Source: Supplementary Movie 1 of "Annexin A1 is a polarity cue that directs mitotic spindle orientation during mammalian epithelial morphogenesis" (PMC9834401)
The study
The authors work with MCF-10A cells, a non-transformed human mammary epithelial line, and ask whether the membrane-associated protein Annexin A1 (ANXA1) affects cell division and the protein LGN, which helps orient the mitotic spindle. They knock down ANXA1 with siRNA and film living cells.

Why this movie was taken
It is the control for the knockdown movies. A clonal line stably expressing GFP-LGN (green) was transfected with a control siRNA for 72 h. DNA is stained with Hoechst 33342 (magenta), added 30 min before imaging. It is a single panel; each frame is a maximum intensity projection of 30 planes 0.6 µm apart, from a widefield DeltaVision microscope with deconvolution. The clock printed in the frames runs from 0.0 to 42.5 min over 18 frames, which fits 2.5 min per frame; the supplement says every 3 min, so the exact interval is unsure. Scale bar 5 µm. Neighbouring cells are also in view.

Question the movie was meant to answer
Where is GFP-LGN in a control cell over time as it goes through division, and does its distribution change?

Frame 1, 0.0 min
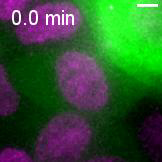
In a mammary epithelium, the angle at which a cell divides decides whether both daughters stay in the layer, and LGN helps set that angle. In interphase LGN lies outside the nucleus, in the cytoplasm and in some epithelia also at cell-cell contacts (MDCK cells, PMC5216124), while its partner NuMA is held in the nucleus. Once the nuclear envelope breaks down in mitosis, LGN can bridge membrane-anchored Gαi to NuMA, which brings in dynein; dynein then pulls on astral microtubules to position the spindle. The knockdown movies ask whether ANXA1 affects this cortical machinery; this cell, given control siRNA, shows how GFP-LGN behaves with ANXA1 presumably intact.

The central cell has not visibly entered mitosis. It is elongated, roughly 27 µm along an axis that runs out from beside the bright neighbour. Its Hoechst-stained chromatin fills a smooth oval nucleus about 16 µm long, with unevenly dense chromatin and darker patches that are probably nucleoli, and no individual chromosomes can be made out. The envelope therefore appears intact, in interphase or at most very early prophase. GFP-LGN is dim and diffuse in the surrounding cytoplasm, with no enrichment at the cell's edge; faint signal over the nucleus could come from cytoplasm above or below it in the projection. The neighbour beside it contains far more GFP-LGN, probably through higher expression or a rounder, thicker shape, and its glare could hide weak cortical signal on the facing side.

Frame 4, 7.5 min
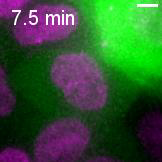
The central cell still keeps its genome behind what looks like an intact nuclear envelope, but the nucleus has begun to deform. It held its smooth oval through 5.0 min, then by 7.5 min its upper part bulges away from the bright neighbour and a shallow dent marks the side below the bulge. The force could come from either side of the envelope. In other cells, dynein pulling on the envelope near the centrosomes indents it in late prophase; in HeLa cells, inward nuclear deformations also increase in late G2 and early prophase, and the early transient ones arise away from centrosomes and track chromatin condensation (PMC10338514). Ordinary nuclear movement in interphase could look the same, and one frame cannot separate these.

The chromatin is finely granular, and the darker, probably nucleolar patches are less distinct in the bulging half. That would fit early condensation and nucleolar disassembly, though a shift in focus could also explain it; no separate chromosomes are visible.

GFP-LGN stays diffuse in the cytoplasm with no cortical enrichment, as expected while NuMA is presumably still confined to the nucleus.

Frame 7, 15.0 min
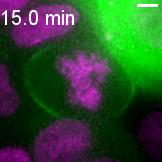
The central cell has entered mitosis and is now in prometaphase, and GFP-LGN has appeared on its cortex at the two ends of the cell's long axis. By 10.0 min a second dent faces the bright neighbour, giving the nucleus a waist. By 12.5 min its chromatin is coarsely clumped inside a still-smooth outline, so the earlier deformation was probably prophase, perhaps with a centrosome on each side. Envelope breakdown falls between 12.5 and 15.0 min: the smooth boundary is lost, leaving compact, brighter chromosomes with projecting arms, not yet aligned.

GFP-LGN shows at most a faint rim at 12.5 min, then clear arcs on two opposite sides at 15.0 min, the longer one away from the bright neighbour. The cell is still an oval, about 25 µm between the arcs and 18 µm across, so LGN marks the axis that was long before rounding. In HeLa cells, chromosome-derived Ran-GTP clears LGN from cortex within about 4 µm of the DNA, which leaves it free to collect at the ends of the long axis (PMC7521479); the gaps here fit that, but glare hides part of the rim. LGN probably binds Gαi at these sites, and NuMA freed from the nucleus can now join it. The cytoplasmic signal is no evidence of depletion: about half of its fall since 7.5 min is shared by neighbouring cells, and it does not fall further as the arcs form.

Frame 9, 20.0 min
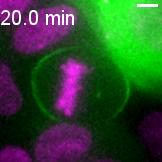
The cell has congressed its chromosomes into a plate, and the spindle is now apparently being pulled as a unit across the cytoplasm. Most chromosomes have aligned by 17.5 min; by 20.0 min the plate is narrower, with an arm or late chromosome still protruding at one end, so this is late prometaphase or early metaphase. Between those frames the plate moves about 4 µm away from the bright neighbour and tilts slightly, while the cell outline shifts far less.

A GFP-LGN focus appears between plate and near cortex at 17.5 min and travels with the plate, staying about 7 µm from it along the expected spindle axis. It is probably a spindle pole, where NuMA can hold LGN, although no matching focus is visible opposite.

GFP-LGN sharpens on the cortex facing both presumed poles. Unequal dynein pulling from these sites could explain the shift. The far arc now reaches past one plate end, so chromosome-based clearing alone fits less well.

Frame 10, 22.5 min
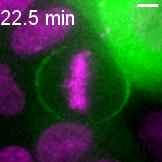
The spindle is now being drawn back toward the middle of the cell, so its earlier shift was an excursion rather than a settled position, and may be one swing in an oscillation. The plate, tighter and close to full metaphase apart from an arm protruding midway along its far side, moves about 2 µm back toward the bright neighbour and turns by several degrees, undoing most of its earlier tilt. The far cortex follows inward by about 1 µm while the near cortex stays put. This continues mitotic rounding: the distance between the two LGN arcs has shortened from about 25 µm at 15.0 min to about 22 µm. Rounding thus accounts for only part of the plate's movement, and pulling by dynein could have shifted in favour of the near cortex.

GFP-LGN persists on both pole-facing cortices. The far arc has retreated from the upper plate end and the near arc extends farther below, leaving a gap beside the lower plate end. This revives chromosome-based clearing as an explanation, perhaps acting with a delay as the plate moves. The presumed polar focus is no longer distinct, so its identity remains uncertain.

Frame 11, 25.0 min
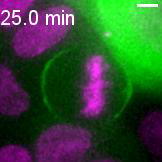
The spindle overshoots the cell's middle, which strengthens the case that it is oscillating. The plate moves nearly 4 µm toward the bright neighbour and ends about 2 µm past the midpoint between the two LGN arcs, after lying about 1 µm short of it. The far cortex also draws in by a little over 1 µm while the near one hardly moves, so the cell is still rounding, but most of the plate's movement is inside the cell. It is still in metaphase: one plate, slightly kinked, with no sister separation.

GFP-LGN remains at both polar cortices, so LGN does not switch sides, but its balance shifts: the near arc weakens by about a quarter as the plate approaches, while the far arc strengthens by about 40%. In flat HeLa cells, LGN falls on the cortex near the chromatin and recovers elsewhere, a feedback that can move the spindle back and forth (PMC7521479). The plate is still about 8 µm from the near pole, farther than the roughly 4 µm over which that clearing acts, so another route is possible. Plk1, for instance, can strip dynein from the cortex while LGN stays (PMC8047419); dynein is unlabelled here.

The near arc's lower end has retreated as the plate approached, fitting chromosome-based clearing. The far arc's lower end also draws back slightly, although the plate moved away.

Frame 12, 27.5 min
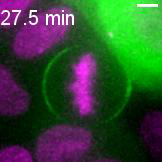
The spindle has reversed again, and this second reversal makes oscillation the best reading of its movements. The plate moves a little under 3 µm away from the bright neighbour, from about 2 µm past the midpoint between the LGN arcs to roughly 0.8 µm short of it. Both polar cortices stay almost still, now about 20 µm apart, so rounding is nearly complete and the spindle itself is moving within the rounded cell. The swing is smaller than the last, and it may be damping toward the centre, although 2.5 min sampling could miss the turning points. The plate is straighter, with a bump still protruding midway along its far side and no sister separation: still metaphase.

GFP-LGN again stays on both polar cortices. The near arc, weaker when the plate lay close, regains its brightness as the plate leaves, while the far arc holds steady. The amount of LGN at the near pole therefore follows the plate's distance in this swing. That could be cause or consequence of the movement, and dynein activity or microtubule contact could still set the pull. The near arc's lower end also extends about 2 µm as the plate recedes, which fits chromosome-based clearing. The far arc does not retreat as the plate approaches, and its lower end is no shorter.

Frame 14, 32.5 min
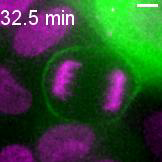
The cell satisfies its spindle checkpoint and enters anaphase from a centred spindle. At 30.0 min the plate still lies within about 0.5 µm of the midpoint between the LGN arcs, fitting damped oscillation, but has broadened from about 4 to 6 µm, probably early sister separation, although a tipped plate would look similar. By 32.5 min two chromatid sets lie nearly 13 µm apart, with arms on the far set trailing inward, as when kinetochores are pulled poleward. Such a wide separation in projection indicates that the division axis lies largely in the imaging plane.

The cell lengthens by about 2 µm, mainly on the side of the bright neighbour, but no furrow is clear. Spindle elongation probably contributes.

GFP-LGN stays sharp through 30.0 min, then dims by roughly a third to a half at the two polar cortices, while the far arc extends toward the equator. Departing chromosomes could relieve equatorial exclusion and clear the poles, since each set now lies only 4-5 µm from its polar cortex; bleaching or cortical stretching could also dim it. In other cells, anaphase NuMA can bind the membrane without LGN, so pulling need not weaken.

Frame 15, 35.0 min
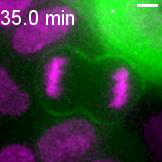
The cell has started cytokinesis, with a furrow placed to give each daughter one chromatid set. The cortex pinches in from both sides, narrowing the waist from about 17 to 11-12 µm. The furrow crosses midway between the sets and nearly perpendicular to their axis, as expected if the anaphase spindle locally activates RhoA and actomyosin, though neither is labelled. The sets move from nearly 13 to 16 µm apart, slower than the initial separation, and their trailing arms have drawn into compact bars. The cell also seems to lengthen by about 2 µm, consistent with anaphase B.

GFP-LGN has nearly faded from both polar cortices and now lines the furrow's flanks. Along the side away from the bright neighbour, where glare matters less, this cortex had no distinct arc midway between the sets at 32.5 min, so signal has been gained there while it was lost at the poles. Uniform bleaching therefore explains the pattern poorly. The far set lies less than 4 µm from its polar cortex, close enough for the chromatin-based clearing described in HeLa cells (PMC7521479), and the same signal would have lifted from the equator as the sets left. Membrane seen edge-on or gathered by the furrow could exaggerate the gain; specific recruitment to the furrow is not established.

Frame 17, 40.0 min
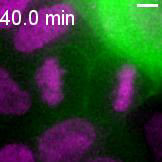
The cell is completing furrow ingression and entering telophase, while LGN leaves most of the cortex. The chromatid sets move from about 16 to 17.6 µm apart by 37.5 min and then barely farther, so segregation is essentially over. Both sets look dimmer and smoother while neighbouring nuclei dim much less. Each spreads over a larger area with little change in its total Hoechst signal, the far one more, suggesting chromatin is decondensing as nuclei reform; the far set may also have tipped.

The furrow deepens from both sides at 37.5 min. By 40.0 min GFP-LGN marks two segments of the boundary between the daughters, separated by a weaker stretch of roughly 4 µm. The daughters are probably still joined there by a narrowing bridge: in this study's tubulin-labelled control, a compact midzone bundle about as wide is still present 10 min after sister separation. Abscission cannot be judged.

GFP-LGN fades along the furrow flanks, while the cytoplasm of the daughters holds nearly steady although neighbouring cells look dimmer at 40.0 min. That is consistent with release into the cytosol as mitotic phosphorylation falls, though glare and daughters flattening could contribute. The remaining line could be residual LGN, brightened because two membranes lie together, rather than new recruitment.

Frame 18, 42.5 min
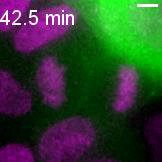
The daughters are rebuilding interphase nuclei, and GFP-LGN has nearly returned to the diffuse cytoplasmic state in which it began. The chromatid sets stay about 18 µm apart, so segregation has ended. The far set is dimmer and fills a more even oval, and the near set, still a compact bar at 40.0 min, has widened by more than half a micrometre. Since 40.0 min both sets have spread while their total Hoechst signal has barely changed, so both are probably decondensing, the near one later. Envelope reassembly is unlabelled.

The two sharp GFP-LGN segments between the daughters have blurred into a faint band about 3 µm wide, with roughly half to two-thirds of the segments' contrast. LGN may be dispersing from there too, although a boundary tilting out of the imaging axis would look similar. Bridge closure and abscission cannot be judged.

In this control cell, then, LGN is cytoplasmic before mitosis, holds both polar cortices from prometaphase through metaphase, gives way at the poles to the equatorial cortex and furrow in anaphase, then disperses. Metaphase spindle swings occurred without LGN switching sides, although the near arc weakened when the plate came close. Whether any step needs ANXA1 requires the knockdown movies.

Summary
LGN, bound to membrane-anchored Gαi, is known to bring NuMA and dynein to the mitotic cortex, where dynein pulls astral microtubules to position the spindle. Here GFP-LGN starts diffuse in the cytoplasm of an elongated cell while the nucleus deforms (7.5-10.0 min) and its chromatin condenses (12.5 min). The envelope probably breaks down between 12.5 and 15.0 min, and LGN arcs appear at the two ends of the cell's long axis. The cell rounds up, from about 25 to 20 µm between the arcs (15.0-27.5 min). Chromosomes congress by 17.5-20.0 min, and the metaphase plate swings between the arcs until about 27.5 min, then settles near the centre. Its plane stays roughly perpendicular to the line joining the arcs, so the cell divides along its original long axis. Sister separation may begin by 30.0 min and is clear at 32.5 min, as polar LGN dims. A furrow cuts midway between the chromatid sets at 35.0 min, with LGN along its flanks. LGN then leaves most of the cortex, and by 42.5 min the chromatin is probably decondensing while LGN is largely diffuse again, apart from a faint band between the daughters.

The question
Yes, GFP-LGN changes its distribution with mitotic stage. It is diffuse before mitosis (0.0 min), forms arcs on both pole-facing cortices from prometaphase through metaphase (15.0-30.0 min), fades from the poles in anaphase while appearing on equatorial cortex that lacked it, the furrow flanks (32.5-35.0 min), and largely disperses by 42.5 min. The movie answers clearly for the main sequence in this cell, best shown at 0.0, 20.0, 25.0, 35.0 and 42.5 min. It answers only partly for how much LGN each side holds, because the neighbour's glare overlaps the near cortex, overall brightness steps between some frames and the images are projections. One control cell cannot show how variable this is or what ANXA1 contributes.

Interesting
First, the plate swings by 2-4 µm (17.5-27.5 min) while LGN stays on both cortices but shifts in balance: the near arc weakens by about a quarter when the plate comes close at 25.0 min, then recovers. In HeLa cells, feedback between chromatin and cortical LGN can drive spindle movement (PMC7521479); dynein activity or microtubule contact could also be responsible. The movement is certain, the LGN change rests on one swing, and the mechanism is a guess. Faster imaging with tagged dynein and spindle poles, with and without Plk1 or Ran inhibition, would test it.

Second, LGN appears on the furrow flanks as it leaves the poles (32.5-35.0 min). Chromosomes nearing the poles could exclude it there and free the equator, or it could be recruited equatorially. The pattern is fairly certain, though edge-on membrane may exaggerate it. A membrane marker, photobleaching and perturbed Ran-GTP could separate these explanations.

Third, the nucleus acquires dents on opposite sides (7.5-10.0 min), roughly the sides where LGN arcs later form, and these also face the ends of the cell's long axis. Centrosomes or cell shape may set the division axis before LGN reaches the cortex, or the dents may reflect chromatin condensation, as in HeLa cells (PMC10338514). I am unsure, since centrosomes are unlabelled and this is one cell. Imaging labelled centrosomes in many cells of different shape, with LGN depleted, would test it.

